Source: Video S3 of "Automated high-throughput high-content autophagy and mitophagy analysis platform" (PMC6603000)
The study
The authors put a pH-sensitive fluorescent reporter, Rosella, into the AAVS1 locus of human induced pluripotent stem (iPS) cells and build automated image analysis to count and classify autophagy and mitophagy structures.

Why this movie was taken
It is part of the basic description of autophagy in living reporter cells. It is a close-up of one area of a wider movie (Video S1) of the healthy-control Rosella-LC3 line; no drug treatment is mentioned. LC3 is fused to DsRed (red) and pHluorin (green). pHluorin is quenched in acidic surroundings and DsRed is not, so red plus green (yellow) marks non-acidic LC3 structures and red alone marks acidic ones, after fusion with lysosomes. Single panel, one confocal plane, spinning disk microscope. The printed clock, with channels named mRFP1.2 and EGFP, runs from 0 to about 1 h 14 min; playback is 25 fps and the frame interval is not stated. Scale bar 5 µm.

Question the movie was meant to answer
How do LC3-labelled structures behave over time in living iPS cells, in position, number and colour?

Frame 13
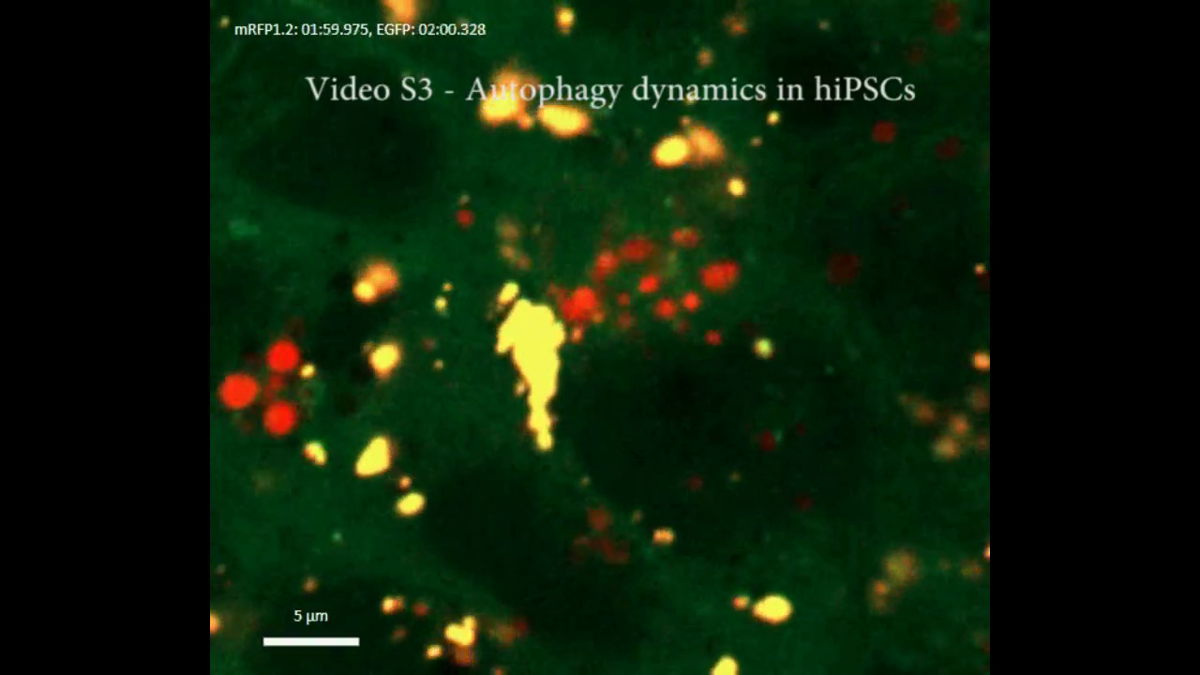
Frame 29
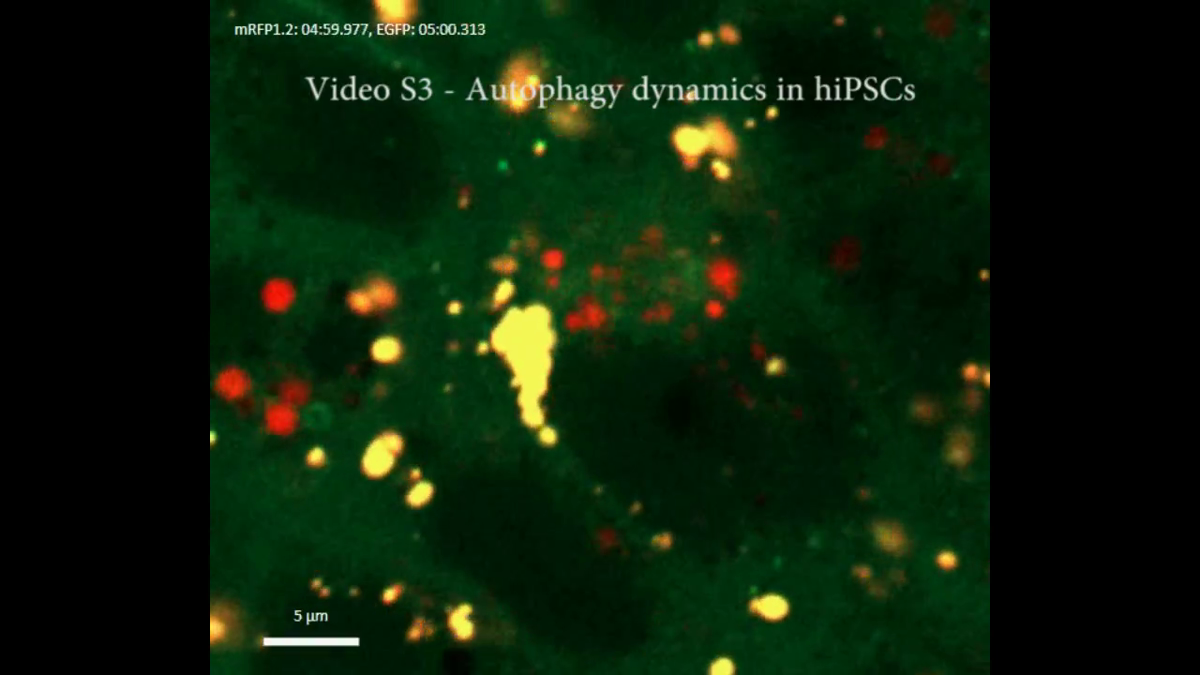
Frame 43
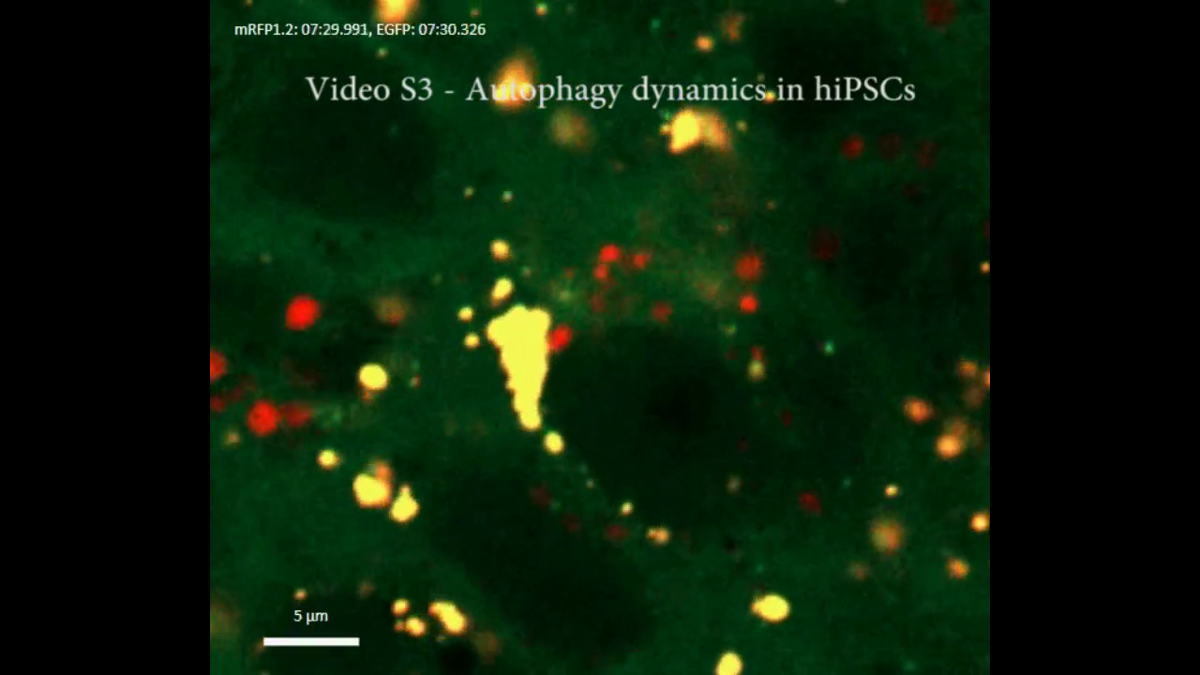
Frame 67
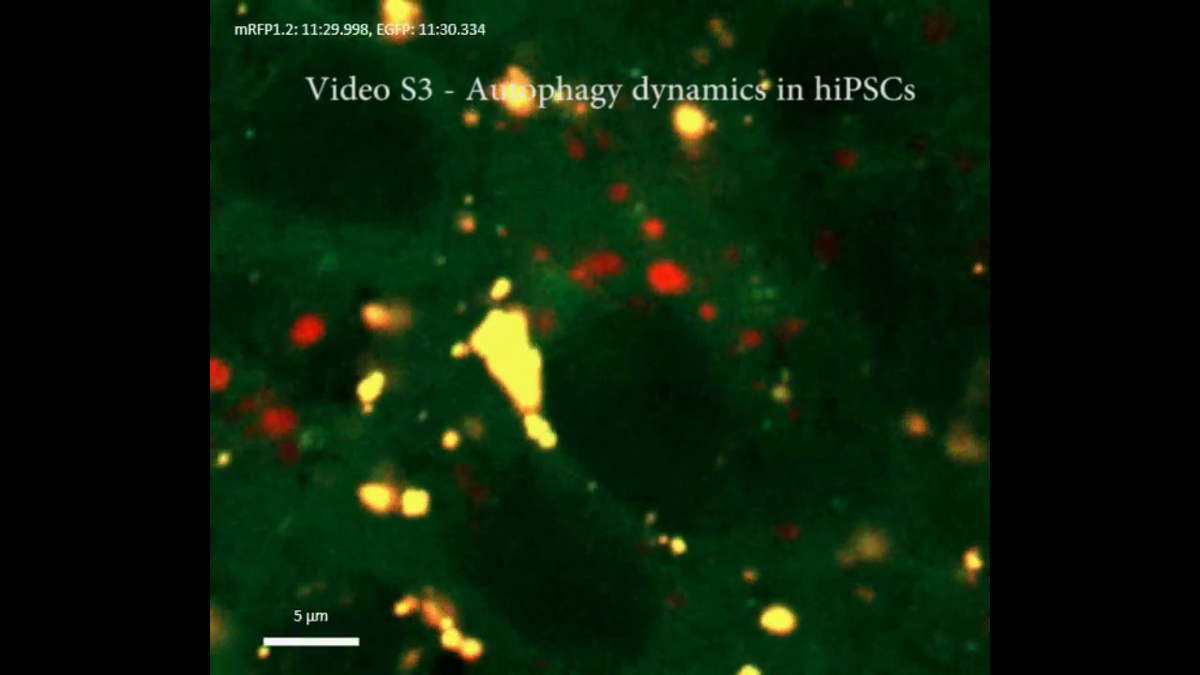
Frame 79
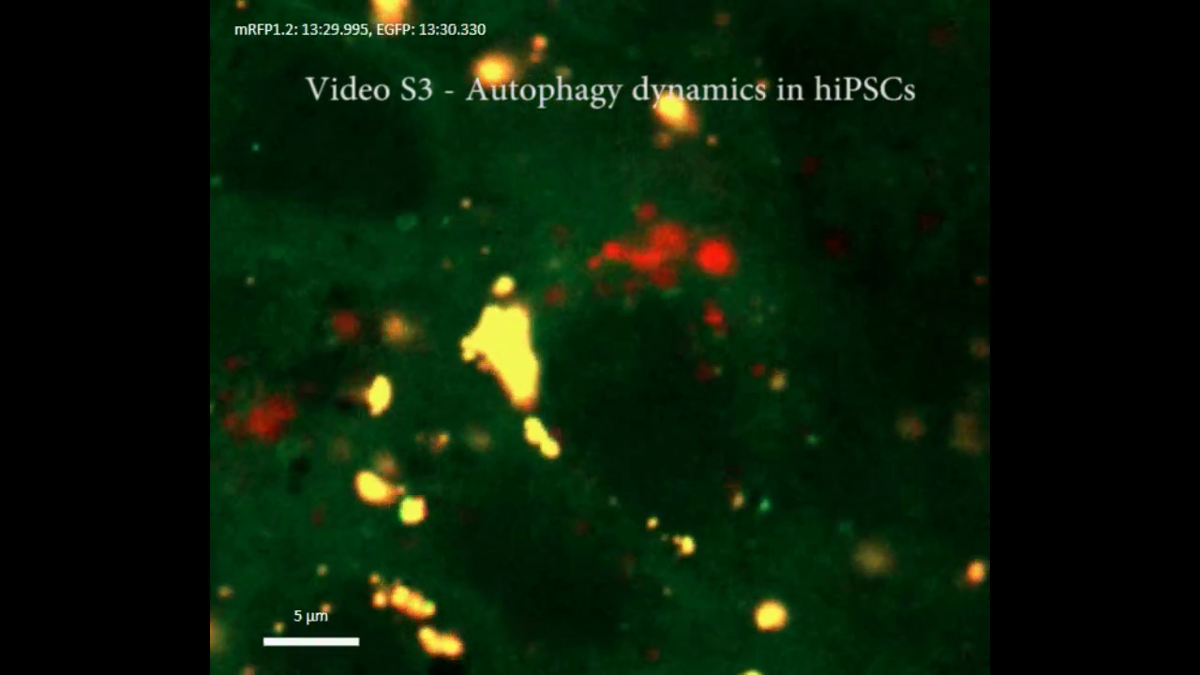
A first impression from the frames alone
PHluorin-rich, DsRed-poor LC3 structures form a third class that the two-state colour code does not predict. Frames: besides yellow and DsRed-only bodies, the dim ring and several small puncta show pHluorin with little visible DsRed, with more such puncta in the lower-left cell late in the movie. Established: both fluorophores are in one fusion protein, so acid can remove pHluorin but nothing in the code removes DsRed. Inference: the cytosol also displays as mainly pHluorin, so these structures may simply have the ratio of the cytosolic LC3 pool and could be the youngest autophagosomes. The yellow bodies, rich in DsRed relative to cytosol, would then be older, partly acidified or aggregated. Slower DsRed maturation, display scaling and saturation are alternatives. If right, 'yellow' is not equivalent to 'newly formed', which matters for automated classification.

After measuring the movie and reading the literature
Some autophagy-marker structures look green, not yellow
In living stem cells with a red-green autophagy reporter, about one in ten tracked bodies (27 of 254), plus one tiny ring seen on and off for about an hour, shows much less red than the yellow bodies; why is untested, and tracking gives no sign that they are young structures on their way to yellow.

The deciding tests (raw ratios against cytosol, neutralisation, early-autophagosome labels, a maturation chase) cannot be done on this video, so what follows is about displayed colour.

The reporter joins DsRed and pHluorin in one LC3 fusion. Acid can darken pHluorin, but the colour code has no way to lose DsRed. Green, red-poor structures nevertheless exist: 27 of 254 isolated tracks, against 204 yellow. Among 200 dim tracks the red/green ratio forms two groups, near 0.33 and 1.65. At matched green, median displayed red is 9 in green spots and 83 in yellow ones. Clipping hides weak red, and the cytosol's red is clipped, but one true ratio seen through one display would not split like this. Some green tracks last up to 24 images, too long for motion between channels. The class is not perfectly clean: intermediates exist, bright members are rare, and the brightest show faint red. The reported late increase in the lower-left cell is absent.

One ring, about 0.9 um wide, was detected in 116 of 238 images from the start to about 62 min; its identity across gaps is inferred. Its lumen is not red.

Are these the youngest autophagosomes? The available evidence leans against it. Of 23 tracks that began green, 16 stayed green and 2 became yellow, and the ratio rose in 12 and fell in 11; S2 gave 15, 11 and 2. Tracks are short, so slow conversion remains possible. An hour-long ring does not look like a brief early stage. A rise of red on the ring would favour maturation, but nearby red bodies bias it.

The more modest half of the idea survives as inference: green bodies may carry cytosol-like LC3, while yellow ones are red-enriched by older reporter, aggregation or partial quenching. Tandem timers show that red/green can report protein age. Against this, mitochondrial Rosella forms one group, not two.

S2 repeats the class (18 of 231 tracks), S1 only weakly; all are one acquisition. S4 agrees by eye.

The authors draw autophagosomes as yellow rings and exclude DsRed-negative vesicles, while one ring detector requires low DsRed; read literally these gates nearly conflict. Their figures plot class counts with bafilomycin, not the ratio. They know the class and discard it. Whether our objects fall below their raw threshold is unknown.

Verdict: a real minority at display level, of a known kind, useful as a caution for automated classification; cause and age order are untested or unsupported.

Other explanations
(1) Display clipping/saturation alone, about 10%: hides weak red, but one ratio through one monotonic display cannot give red 9 and 83 at equal green. (2) Slow or incomplete DsRed maturation, about 50% as contributor (the mechanism behind the best explanation): supported only by analogy; mitochondrial data do not show a green-only group. (3) Motion between sequential channels, under 5%: red searched within 5 px, and green tracks last up to 24 images in S3 and 47 in S2. (4) Ring as stable LC3-decorated single-membrane or stalled vesicle, about 40%: fits persistence; such LC3 conjugation is known but was shown on engulfment or drug-treated vacuoles; no marker here. (5) Ring as early autolysosome of Fig. 1A, about 10%: lumen shows no red excess. (6) Partial acidification of yellow bodies, about 30% as contributor: lowers green; not separable here. (7) Green autofluorescence or labelled droplet shell, about 10%: not excluded.

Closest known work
Nearest: PMC6603000 (source, opened): same line; knows DsRed-negative vesicles and removes them by threshold. New here: their share (27 of 254 tracks), bimodal displayed ratio, lack of directional colour change, one persistent ring. PMC6548237 (passages opened): mCherry-sfGFP timers in plants, ratio reports protein age and cytosolic red can be undetectable; same principle, not LC3. PMC4207750 (passages opened): pHluorin-mKate2-LC3, non-acidic puncta double positive; no green-only class in passages read. PMC8732932 (passages opened): RFP-GFP-LC3 puncta scored as neutral (yellow) or acidic (red), noting most groups only discriminate these two; no green-only class in passages read. PMC6625982 (passages opened): LC3 puncta that are p62 aggregates. PMC5813257 (passages opened): LC3 on single-membrane vacuoles after engulfment or monensin; no untreated iPS ring, no tandem ratio in passages read. Searches (7) covered titles and abstracts only.

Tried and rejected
First spot script gave no output and was rerun. First ring tracker jumped to bright bodies; replaced by a masked detector with a control region. Unmasked green-only tracks were inflated by rims of saturated bodies and gave 2 green-to-yellow, 4 yellow-to-green among 74; superseded by masked tracks, which gave 2 each way in both S3 and S2. Apparent rise of red on the ring (rim dR -6.8 to about 10) would favour maturation; not accepted because nearby red bodies bias the early background, but not disproved. Late rise of green puncta in the lower-left cell not found. S1 shows the class only weakly. S5 comparison limited by its own scaling.

